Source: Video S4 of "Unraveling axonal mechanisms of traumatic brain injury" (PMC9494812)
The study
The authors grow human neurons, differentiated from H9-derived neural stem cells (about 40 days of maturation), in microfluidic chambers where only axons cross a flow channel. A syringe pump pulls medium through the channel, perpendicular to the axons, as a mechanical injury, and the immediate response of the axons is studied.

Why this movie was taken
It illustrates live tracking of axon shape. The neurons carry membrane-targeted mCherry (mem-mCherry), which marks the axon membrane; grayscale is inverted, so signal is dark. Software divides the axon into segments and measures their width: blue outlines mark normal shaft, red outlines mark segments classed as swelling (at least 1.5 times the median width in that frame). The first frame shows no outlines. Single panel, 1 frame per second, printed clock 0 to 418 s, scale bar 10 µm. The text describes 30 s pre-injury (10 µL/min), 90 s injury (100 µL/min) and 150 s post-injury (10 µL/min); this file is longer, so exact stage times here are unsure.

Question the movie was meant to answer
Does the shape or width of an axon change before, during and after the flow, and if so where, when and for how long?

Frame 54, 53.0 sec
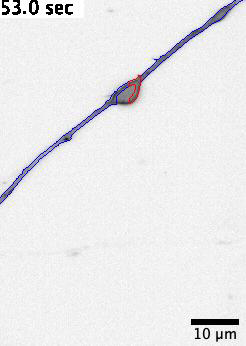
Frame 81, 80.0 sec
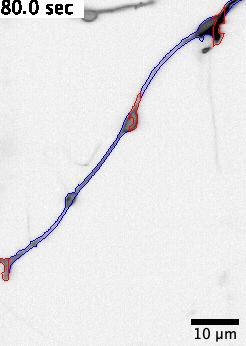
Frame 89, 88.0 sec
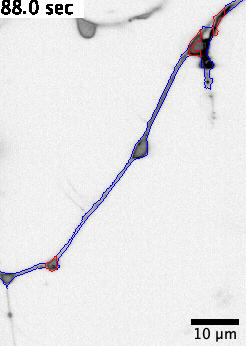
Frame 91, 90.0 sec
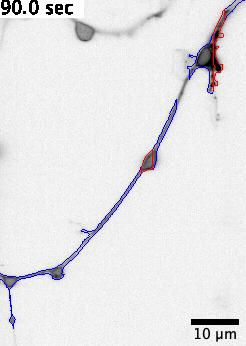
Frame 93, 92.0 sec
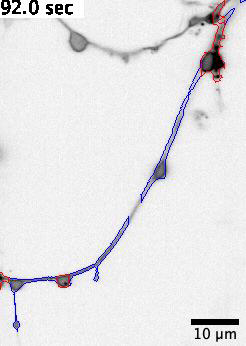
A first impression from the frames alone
A pre-existing varicosity loses a membrane lobe within about two seconds, and the axon stays continuous. Frames: the belly is drawn into a blunt finger by about 70 s, is a thin tether at 71 s and is gone by 72 s. The remaining bulge keeps less than half its former area and does not regrow by 418 s. The shaft is later seen intact. Inference: drag probably pulls membrane and cytoplasm off a soft bulge while the cytoskeletal core holds. This would be an injury response opposite to swelling: the varicosity becomes a site of material loss, and the lost volume is invisible to a width-based swelling count. No free lobe was clearly caught, so draining into the shaft is not excluded.

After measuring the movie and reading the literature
Flow can pull drops off axon bulges
In one movie of living human axons under strong fluid flow, two of about seven bulges were stretched into a finger or drop and disappeared within about a second, most likely pinched off, while the axons stayed in one piece.

Limits first: no freed lobe was imaged, there is no cytosolic marker in these bulges, and no no-flow control was examined. The claim rests on two events in one movie, among about seven visible bulges; the rest do not shed.

The main axon carries a spindle-shaped bulge from the start, about 25 µm² for a minute. As flow builds, seen by a background fibre displaced downstream, its downstream belly sags, rounds into a finger and reaches 35 µm² at 70 s. One frame later a thin tether of about 11 µm hangs from a small residue; one frame after that it is a stub. The bulge stays below half its original area for the rest of the movie, with only a slight late rise. The shaft blurs at the moment of loss and is then continuous.

A second event, not listed by the first reader, is clearer. On another axon, free of overlay, a round bulge lengthens from frame 126, acquires a narrow neck at frame 131, and at frame 132 is replaced by a bare curved tether that shortens over 8-10 s. Local signal falls by 83% and the axon persists. A drop, a neck, then a recoiling thread is what pinch-off predicts; that drag causes it is inference.

Could the lobe have emptied into the axon? Shaft outlines were no wider afterwards. Against my reading, left-shaft signal and near-left width rose briefly around frames 69-72, and left beads grew slowly more than 10 s later. These measures are noisy and the early gain did not last, so drainage is unlikely, not excluded. Bursting is another possibility. Video S5 contains a look-alike, but in an unidentified body that ends as a pale ball on a tether, so it is not counted. Video S6 shows tethered blobs without loss, and S7 none. Debris passed at about the same time and may have helped the first event.

The source paper prints before and after of the first bulge in Fig. 2B without showing the loss; passages read describe disappearing swellings as waxing and waning. Its dextran test found no significant uptake, which does not test the neck here. Several figures remain unopened. The nearest opened work shows flow-induced reversible varicosities and force-promoted large-vesicle extrusion in worms. What remains new is the direct sequence by which an axonal bulge is lost while its axon survives: a new case of a known mechanical kind.

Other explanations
(1) Drainage into the shaft, about 9%. For: the transient rises just listed; left bead 319 px² in the blurred frame 72; left beads enlarge slowly later (134 px² at frame 73, 92 at 78, 142 at 86, 167 at 92, 234 at 110, 310 at 320). Against: the gain does not last through frames 73-78, slow growth begins over 10 s later, outline width falls, and drainage does not predict a bare tether after a necked drop. (2) Lobe bursts instead of leaving whole, about 5%. For: in Video S5 the end state is a pale ball (about 6k signal) on a tether after a 74k blob, which could be a leaked remnant. Against for events 1-2: membrane signal goes too, with no ball remaining on the tether. This also means that Video S5 cannot prove pinch-off. (3) Separate object stuck to the axon, about 5%. Against for event 1: bulge continuous with shaft and present from frame 1, with a residue left. Less excluded for the side-hanging bulge of event 2. (4) Focus, overlay or detection artefact, about 1%: deficit lasts about 350 s and event 2 is overlay-free. Possible co-trigger: debris. A very dark object (118 px²) appears only in frame 72 below the site and debris lands upstream from 72 s; it does not explain the earlier gradual stretch.

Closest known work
Nearest opened: PMC7886671 (Gu review, passages): fluid puffing induces varicosities within seconds that slowly recover; same kind of stimulus, but formation and recovery, with no shedding in the passages read. PMC11386954 (Wang et al. 2024, passages): mechanical force promotes large-vesicle extrusion from C. elegans touch neurons, and it cites exopher-like release from kidney cells under fluid shear; same theme, different process, place and time scale. PMC9494812 (source, passages and figures): same movie, swelling counts only. Not opened, search abstract only: PMC4928115 (shear-drawn neutrophil tethers that break), PMC8785443 (compression-induced varicosities), PMC11706780 (membrane mechanics of axon pearling). What is left as new: the direct sequence of bulge, neck, bare tether and lasting loss on an axon that stays continuous, in 2 events.

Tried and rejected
Shaft signal by column maximum was too noisy because overlay filling corrupts intensity; its adverse transient values are reported, not used as proof. Filled-outline width is coarse and disturbed near the bulge at frames 69-71. High gain washed the image out. The dark object of frame 72 was considered as the free lobe and not accepted: compact, much darker, off the tether line. Signal below the tether line after frame 72 was uninformative. Calling Video S5 a repeat was withdrawn: the body's identity is uncertain and bursting is not excluded. The first reader's 'opposite to swelling' is softened, because the bulge grows before it is lost.

